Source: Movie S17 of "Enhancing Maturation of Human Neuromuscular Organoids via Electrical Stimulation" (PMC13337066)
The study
The authors grow neuromuscular organoids, containing spinal cord neurons and skeletal muscle, from human iPSC-derived neuromesodermal progenitors. They apply electrical pulses at different stages and for different durations, and compare them with non-paced controls.

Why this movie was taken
It shows one day 75 organoid from the chronic "increasing" group: 30 min of pulses every other day from day 30 to day 60, with settings raised every 10 days (0.5-1 Hz, 5-10 V, 2-10 ms). Pacing had stopped about two weeks earlier. The line is probably WTC-11 with GFP-tagged titin (not stated for this movie), but this is a brightfield view with no fluorescent marker. Single panel: the organoid fills roughly half the frame, and its outer border is what the authors track. It sat in very little medium to limit drifting. Recordings of this type lasted 10 min at about 0.096 s per frame; the file has fewer frames and no clock, so its real duration is uncertain. Scale bar 50 µm.

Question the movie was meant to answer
Without stimulation during filming, does the organoid border move, and if so how far, how often and in what pattern?

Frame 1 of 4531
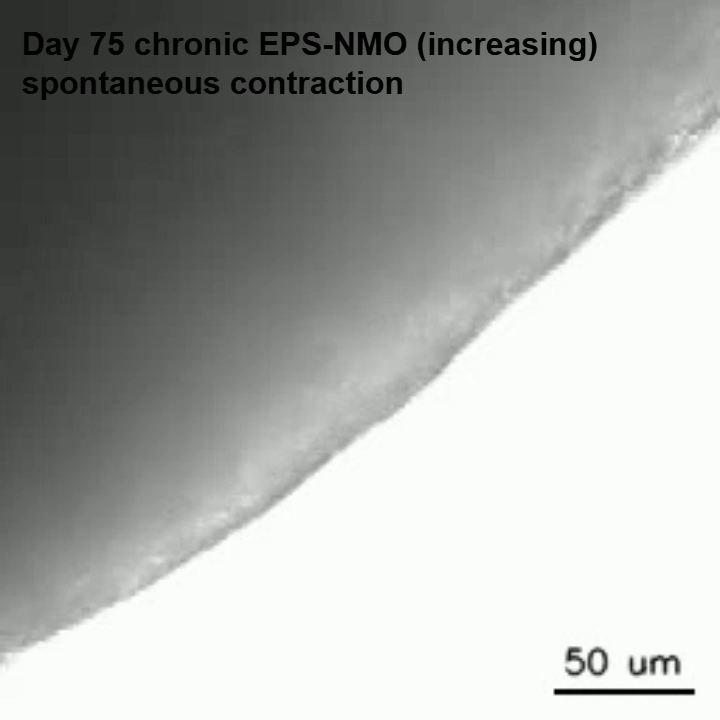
This organoid joins two tissues that arise from the same neuromesodermal progenitors: spinal cord neurons, including motor neurons, and skeletal muscle. In neuromuscular organoids generally, motor neurons fire spontaneously within spinal-like circuits and release acetylcholine at neuromuscular junctions. The muscle fibres depolarise, calcium leaves the sarcoplasmic reticulum, and sarcomeres shorten; calcium reuptake and the elasticity of titin and the surrounding matrix then restore length. Immature fibres can also twitch without nerve input, so movement alone will not reveal who triggers it.

The border serves as a mechanical readout. It should move only when enough fibres shorten together, and close enough, to pull on the surface. With pacing finished about two weeks ago, any contraction would reflect the tissue's own activity, and perhaps a lasting effect of training, which needs the unpaced controls to judge.

At present the tissue looks compact and intact: its deep mass blocks the light, while the thinner, finely textured rim ends in a continuous, gently undulating edge with no obvious shed cells or blebs. Individual fibres, neurons and junctions cannot be resolved, so I can't tell whether muscle lies directly beneath this stretch. Nor can one frame show whether the muscle is relaxed or contracting; this edge is simply the reference position.

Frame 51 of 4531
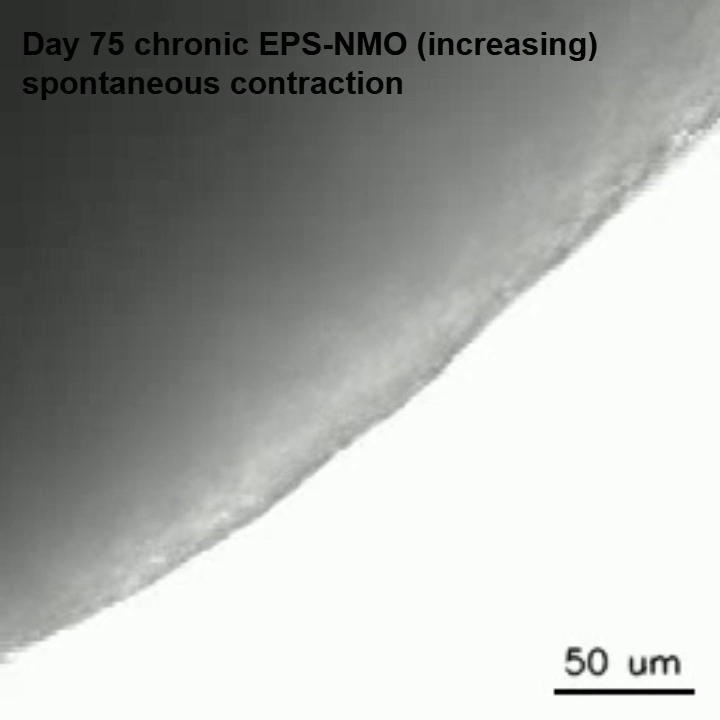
The muscle probably gives its first brief tug in this interval, which lasts about 5 s. After some 3 s of near-perfect stillness the whole visible border draws inward by about 0.7 µm and is back within a second. The rim tissue just beneath goes with it, and at rest the edge wanders by less than 0.1 µm, so this small excursion stands well clear of the flicker. The speed and recovery fit a twitch: fibres shorten as calcium is released, then relax as it is pumped back and stretched matrix and titin recoil.

The pull is nearly equal along the border, so the active fibres probably lie deeper or farther round and drag this surface as a unit. A small knock to the dish could look similar, and one event can't settle it. Whether motor neurons triggered it is also unknown, because engineered human muscle without neurons can twitch spontaneously too (PMC6516829). The organoid ends the interval where it began, giving a stable baseline.

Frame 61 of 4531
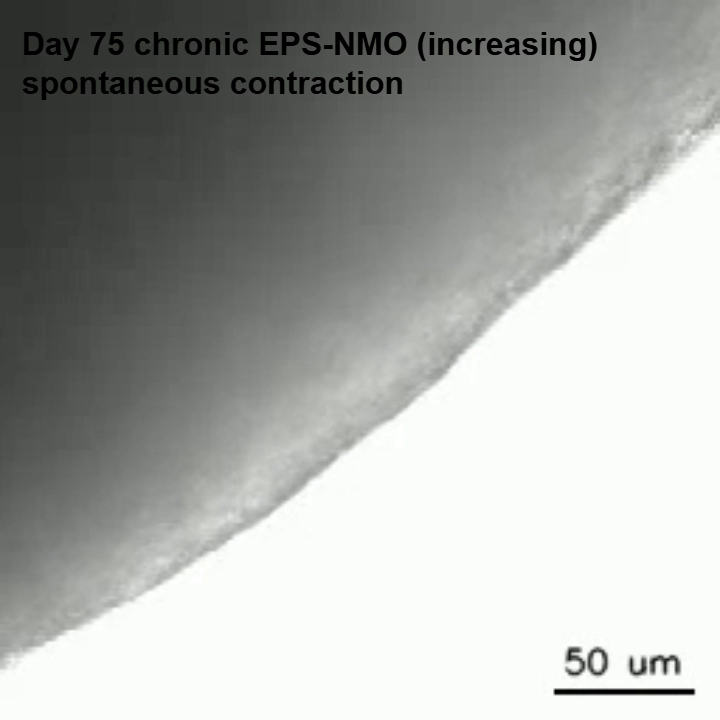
The organoid's rim moves again, this time outward, about 2 s after the inward tug and probably within about half a second. The border sits roughly 1-3 µm farther out toward the medium along most of the visible stretch. The rim tissue travels with it, and some bright speckles just beneath the surface soften or change, as if the tissue also moved a little in depth. The edge holds still at first, then shifts, so this is a quick step rather than steady drift.

Because the edge keeps its undulations, the surface is being carried largely as a unit rather than puckered by a few fibres directly beneath it. Fibres elsewhere may have shortened and pushed or rolled this side outward; recoil from the earlier tug or a drop in tone would act the same way. A slip of the unanchored organoid in its shallow medium is possible too. A return toward the baseline would favour a twitch, while a lasting offset would favour a slip or a sustained change in tone.

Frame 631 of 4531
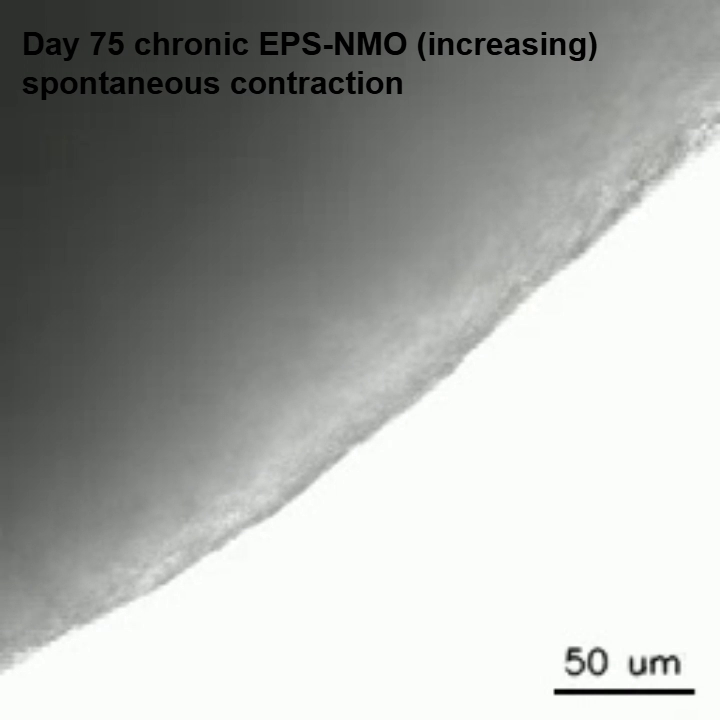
The muscle probably twitches again, against a slow creep of the whole organoid. The outward step just before loses more than half its size within about 2 s, which favours a contraction over a simple slip. About 11 s into this interval, which lasts about a minute, the border jumps 1-2 µm outward and some 2 µm along its own line, then returns almost completely within about 1.5 s. A weaker outward flick of about 0.4 µm follows some 16 s later. Each is larger at one end of the border than the other, as expected if fibres deeper or on another side shorten and rock this flank outward. An outside knock could also rock it, so the muscle origin is likely rather than proven.

Between these events the tissue slides evenly, about 1.5 µm outward and 3-5 µm along the edge. Such steady one-way motion does not resemble a twitch, which relaxes as calcium is pumped back into the sarcoplasmic reticulum. Passive settling or turning in the shallow medium probably explains it. Contractions must therefore be read as brief departures from a moving baseline.

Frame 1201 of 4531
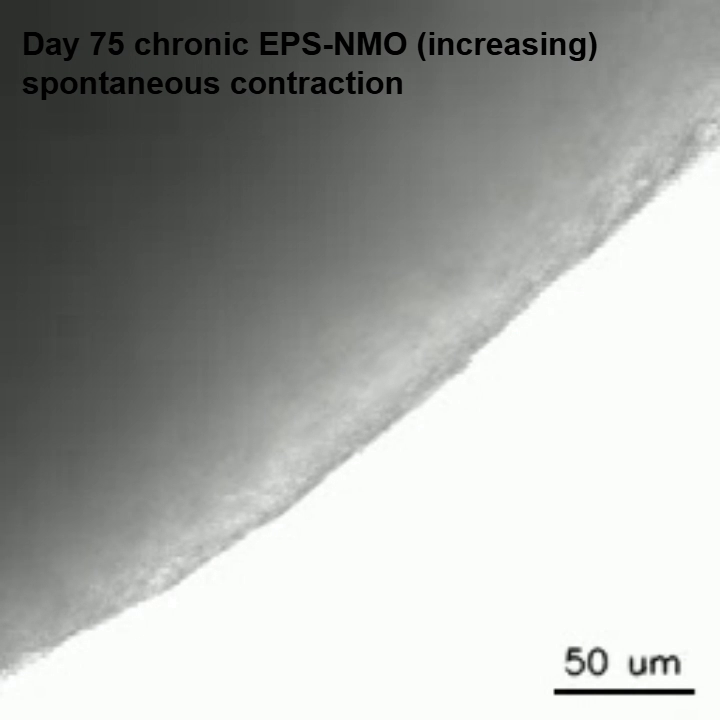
A local group of muscle fibres probably contracts: about 26 s into this interval, the border dimples inward and recovers within about 1.5 s. The pull reaches nearly 2 µm at its centre and fades to almost nothing toward one end, and the rim tissue beneath moves in with the edge. That bending matters biologically. A knock or a rigid shift would move the border evenly or tilt it, whereas shortening near the surface draws in one patch and lets it go. As this interval ends, the middle of the border is again drawn in, more gently, by about 0.7 µm, and has held there for about a second.

Beneath these events the organoid keeps creeping, about 2 µm outward and 2-4 µm along the edge, at a nearly even pace over about a minute. The creep fits settling in shallow medium; slow relaxation of tone remains possible. Brightfield does not tell whether motor neurons fired the fibres or the fibres fired by themselves.

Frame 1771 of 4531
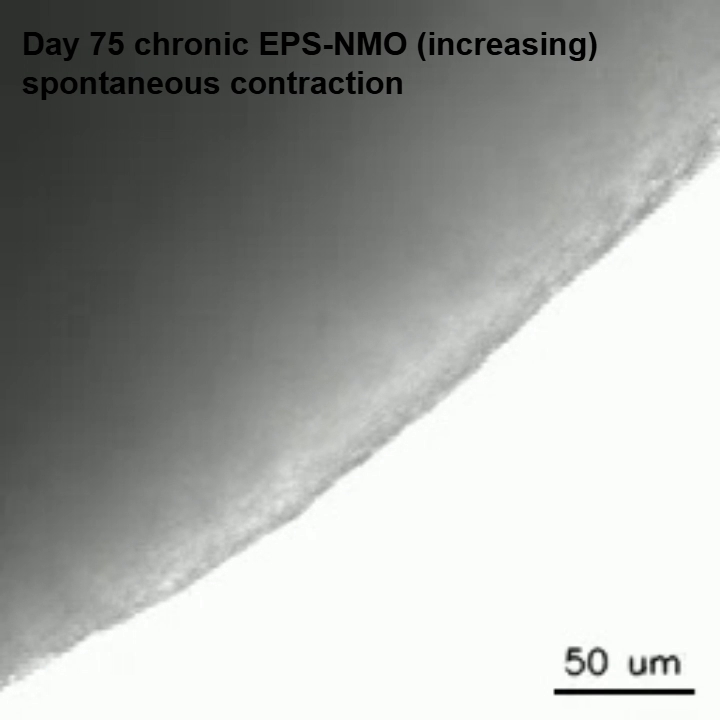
The muscle pulls the border inward at least twice more. The shallow tug present at the start relaxes within about 3 s. Some 17 s into the interval a slower pull begins, strongest at the opposite end from most earlier movements, where it reaches 1-1.5 µm. It also carries the rim back along the edge by about 1 µm, lasts about 4 s and recovers. A sustained pull of this kind fits several fibres firing repeatedly so that their twitches fuse, though nothing here records the firing. About 25 s later a fast dimple of 1.5-2 µm appears and vanishes within about 1.5 s, over nearly the same stretch that dimpled before. A recurring site suggests one contractile group lies near that part of the surface, whereas the slow pull seems to come from another.

The slow slide continues underneath, about 3 µm outward and 2-4 µm along the edge over about a minute, building evenly. The surface step that had sharpened is blunter, which suggests slight tilting. Passive settling still explains the creep, but not these reversible events.

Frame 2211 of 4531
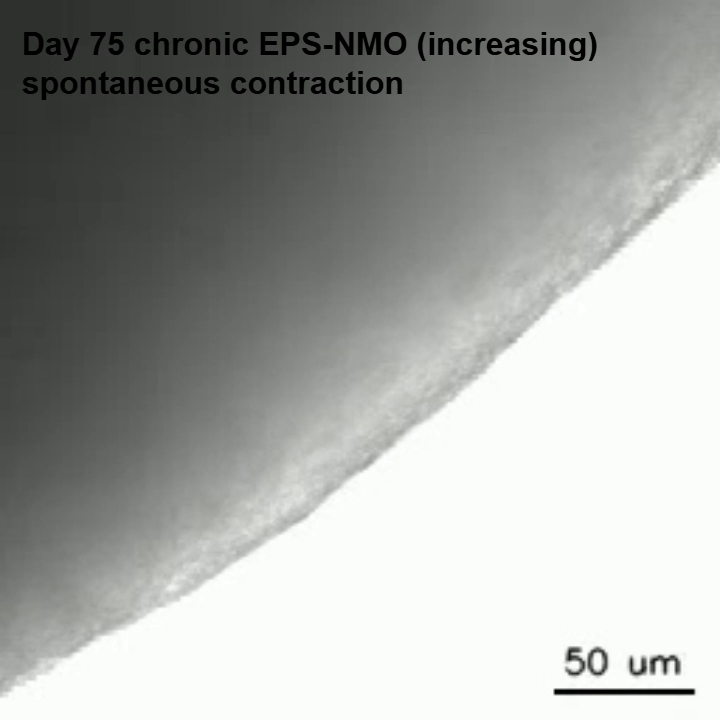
The organoid gives another quick jerk, now outward: about 15 s into the interval the border jumps by about 1 µm at one end and half that at the other, and is back within about 1.5 s. A smaller flick of about 0.4 µm follows some 9 s later. The graded displacement resembles the earlier outward events, so fibres deeper or round the side probably shorten and rock this flank outward. A recoil caught after a brief inward pull could look the same, as could an outside knock. No inward dimple is seen at the surface here, so the contractile group near this stretch is either quiet or too brief to catch.

Underneath, the sideways slide has slowed, while the outward creep keeps about its earlier pace of 3 µm per minute and is slightly larger at one end. Over somewhat less than a minute this adds about 2 µm outward and 1-2 µm along the edge. This fits an unanchored tissue still settling and turning slightly; a gradual fall in tone could also contribute outward motion, but nothing points to it specifically.

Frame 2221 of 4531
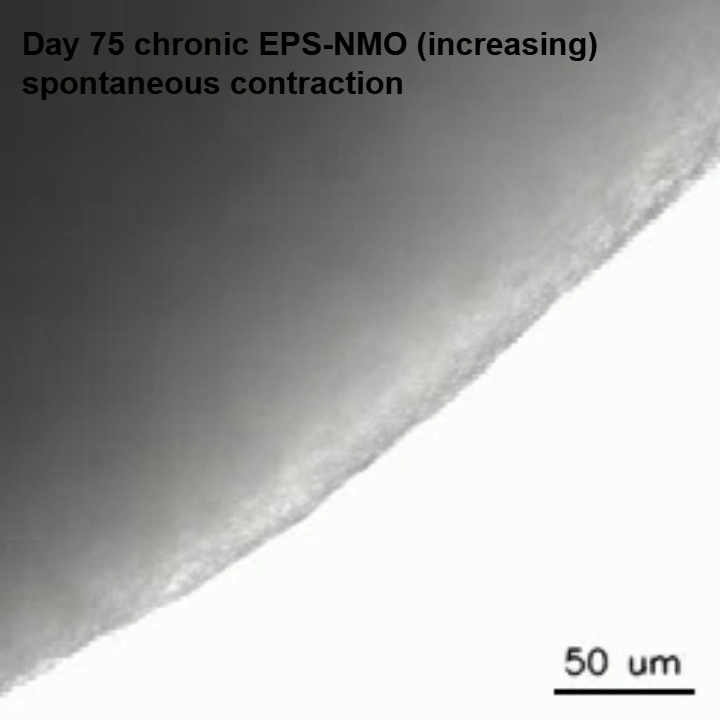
The muscle produces no detectable contraction over this interval, probably about a second. The surface step and the smaller undulations beside it stay in place to within about a micrometre, and the rim neither puckers nor draws inward. The slow slide is also imperceptible here, as expected for creep of only micrometres per minute.

This comparison is more telling than the recent ones because the moments lie only a few tenths of a second apart, close to the time a skeletal twitch takes to rise and relax. A strong contraction held for most of this second should have displaced the border, but a very brief twitch could still fall between them. Motor neurons may be silent, or may be recruiting too few fibres to move the surface; brightfield can't tell which. Fine rim texture looks slightly crisper in places, but without displacement of the edge it is not evidence of fibre shortening.

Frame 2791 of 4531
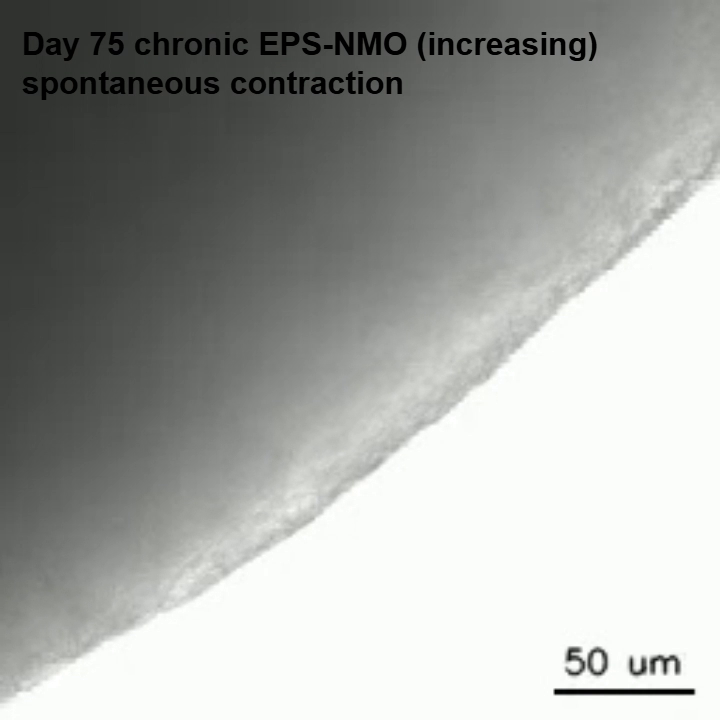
The muscle probably twitches once clearly in this interval of about a minute: some 39 s in, the border jumps outward by about 1 µm at one end and half that at the other, and most of this is reversed within a second. It repeats the form of the earlier outward jerks, which suggests the same deeper or more distant fibres rock this flank each time. The long quiet stretch before it shows that the activity is sporadic rather than a steady beat. A knock to the dish is less likely to keep producing the same gradient along the border, but is not excluded.

The outward creep goes on, adding about 2.5 µm at a nearly even pace, slightly more at one end, with 1-2.5 µm along the edge. The step that had persisted along the mid-border is much flatter, while small notches nearer the faster-moving end stand out, as expected if tilting brings another depth of the surface into profile. The creep itself shows nothing about whether motor neurons are active.

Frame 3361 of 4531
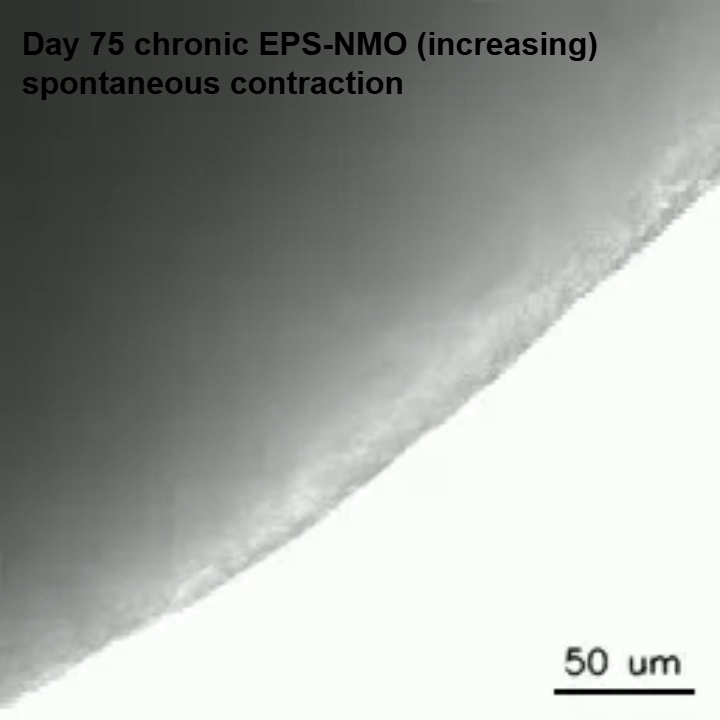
The muscle is nearly quiet in this interval of about a minute. The only clear candidate is a small outward flick of about 0.5 µm, fading to almost nothing at the other end of the border, some 31 s in and gone within about 1.5 s. It has the gradient of the stronger outward jerks but half their size, so fewer fibres may have been recruited, or the moment sampled may have missed the peak. No part of the rim is drawn inward clearly enough to suggest shortening just beneath the surface.

The creep continues more slowly, about 2 µm outward, evenly through the interval, with about 1-2 µm along the edge. The outward displacement is similar at both ends of the visible border, so there is less sign of turning than before. Slow loss of muscle tone could also let the edge move outward, but would not so readily carry surface features sideways; passive settling remains the simpler account. Quiet at this border does not show that motor neurons are silent, because weak or deep fibre activity need not reach the surface.

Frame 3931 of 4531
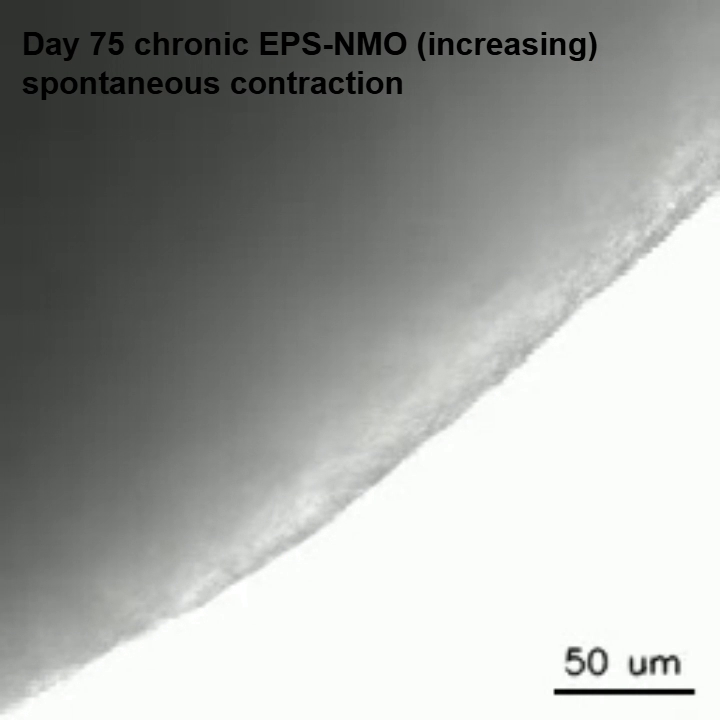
The muscle becomes active again, with two brief jerks about 12 s apart. Each carries the border outward by about 1 µm at one end and half that at the other. In both, most of the shift is gone within about a second. Their near-identical size and gradient suggest that the same set of fibres fires twice, in a place where shortening rocks this flank outward. Spinal circuits in such organoids can drive the muscle rhythmically, and blocking acetylcholine receptors with curare stops contraction in other neuromuscular organoids (PMC8782584). Still, two events do not make a rhythm, and nothing here records the neurons.

Between the jerks the organoid keeps creeping, about 2 µm outward at roughly the pace of the minute before, while the slide along the edge fades to about 1 µm or less over most of the border. A small notch persists near the end that led the earlier turn. A local fibre group pulling there should draw the neighbouring rim inward and release it, but the jerks are gentlest near that end and move outward, so the notch is more likely a passive feature of the surface.

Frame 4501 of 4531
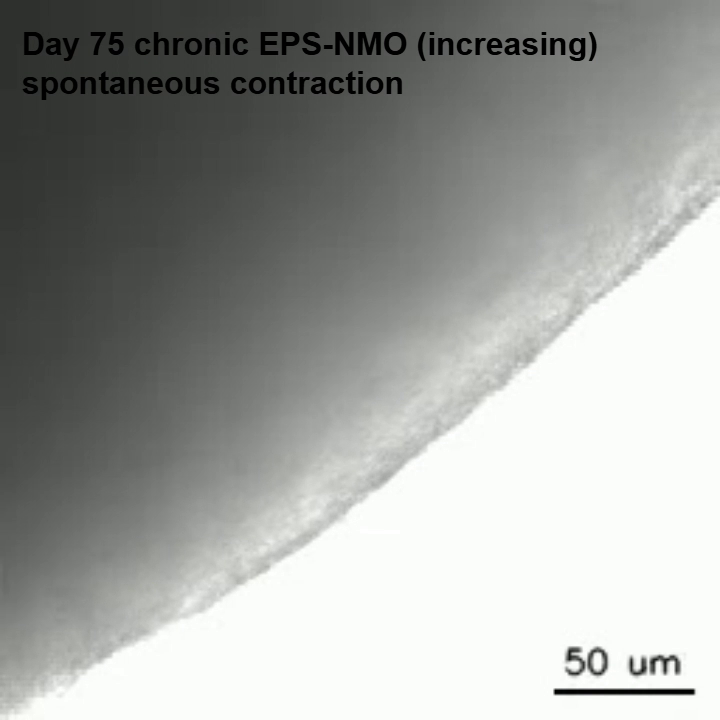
The muscle shows at most weak activity in this interval of about a minute. About 7 s before its end the border flicks outward by about 0.4 µm and returns, slightly less at one end, as the stronger outward jerks did. Smaller wobbles earlier are too close to the noise to call. No patch of rim is clearly drawn inward, so the fibres that dimpled the surface in the first half have probably been quiet, or their pulls have been too brief to catch.

The creep is slowing, to a little under 2 µm outward over the minute, with almost no slide along most of the edge. That fits an unanchored organoid settling in shallow medium. The small notch survives, and a short crease running from it into the rim is easier to see. It is probably a shallow fold between neighbouring surface lobes, brought into profile by slight tilting. Fibres tugging there could also deepen it, but they should draw in the flanking tissue, which keeps its course. Taken with the earlier events, the organoid is contracting sporadically and weakly rather than beating to a rhythm.

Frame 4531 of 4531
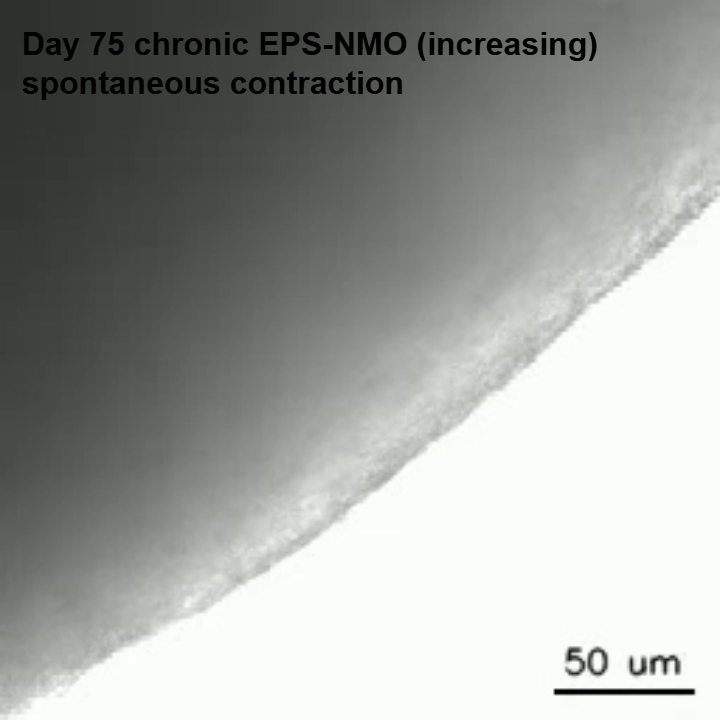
The muscle shows no detectable shortening and recovery in these last few seconds. The border, its notch and the short crease beside it stay in place, with no inward pull on the flanking rim. The slow drift is too small to see over so short a time, which fits settling at only micrometres per minute.

As these moments lie roughly half a second apart, a strong, sustained contraction should have shown, though a brief twitch could still slip between them. The unchanged crease gives no support to fibres actively tugging there; a passive fold remains likelier.

The organoid therefore ends between contractions, displaced by slow creep but having shown a scatter of brief, reversible jerks along the way. Such pauses are expected of sporadic activity and do not show that the motor neurons have fallen silent. Whether earlier pacing altered this spontaneous contraction needs comparison with unpaced organoids.

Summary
This organoid combines spinal cord neurons and skeletal muscle. In such tissue, motor neurons can release acetylcholine at neuromuscular junctions, so that fibres depolarise, release stored calcium and shorten; immature fibres can also twitch alone. The border moves only if enough fibres pull together.

Two kinds of movement overlap. The first is a set of brief, reversible jerks of about 0.5-2 µm, probably muscle contractions. Times assume 0.096 s per frame, or about 7 min in all; a 10-min recording would stretch them. A tug inward (frame 41, 4 s) is followed by jerks outward (65 and 177; 6 and 17 s). Then come inward pulls at 905, 1193-1225, 1369-1409 and 1641 (87, 115-118, 131-135 and 158 s), and outward jerks at 1929, 2625, 3473 and 3601 (185, 252, 333 and 346 s). The second is slow creep, 16-20 µm outward and about 14-24 µm along the edge by the end. It runs outward at 2-3 µm per minute while the sideways slide fades, which fits passive settling.

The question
Yes, the border moves without stimulation. After the creep is subtracted, about eleven clear events stand out, roughly 1.5 per minute, with a few weaker ones near 0.4 µm (345, 3113, 4425). Most recover largely or fully within about 1.5 s; the pulls at 1193-1225 and 1369-1409 last about 4 s. Gaps run from about 2 s to 70 s, so the pattern is sporadic rather than rhythmic. One frame in eight was measured, so the count is a minimum and the peaks may be underestimated.

The best evidence for muscle is at 905 and 1641, when one stretch dimples inward by up to about 2 µm and releases. The outward jerks tilt the border more evenly; they fit contraction elsewhere, but recoil or a knock is not excluded. The movie does not show whether neurons trigger the events. The single unpaced day 75 recording has fewer but larger pulls, two of them about 3-4 µm, so one organoid per group can't show a lasting effect of pacing.

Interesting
First, the dimples at 905 and 1641 arise at nearly the same place about 70 s apart, while the slow pull at 1369-1409 is strongest at the other end. This suggests at least two contractile groups, with moderate confidence. Calcium imaging at both sites, then curare, would show whether neurons drive them. Curare blocks contraction in other neuromuscular organoids (PMC8782584).

Second, inward pulls occur only up to 1641 and the clear jerks after it are all outward. The active fibres may have changed, or sparse sampling may catch different phases of one movement. Confidence is low; tracking every frame around each event, with the whole organoid in view, would tell.

Third, the border also creeps outward in the unpaced and stable day 75 and increasing day 60 recordings, by about 8-45 µm, so the creep needs no contraction training. Here rim tissue at one end slid about 10 µm farther than elsewhere, so the motion is not strictly rigid. Flattening or rolling in shallow medium is likely, with moderate confidence; a fixed organoid and surface beads would test it.

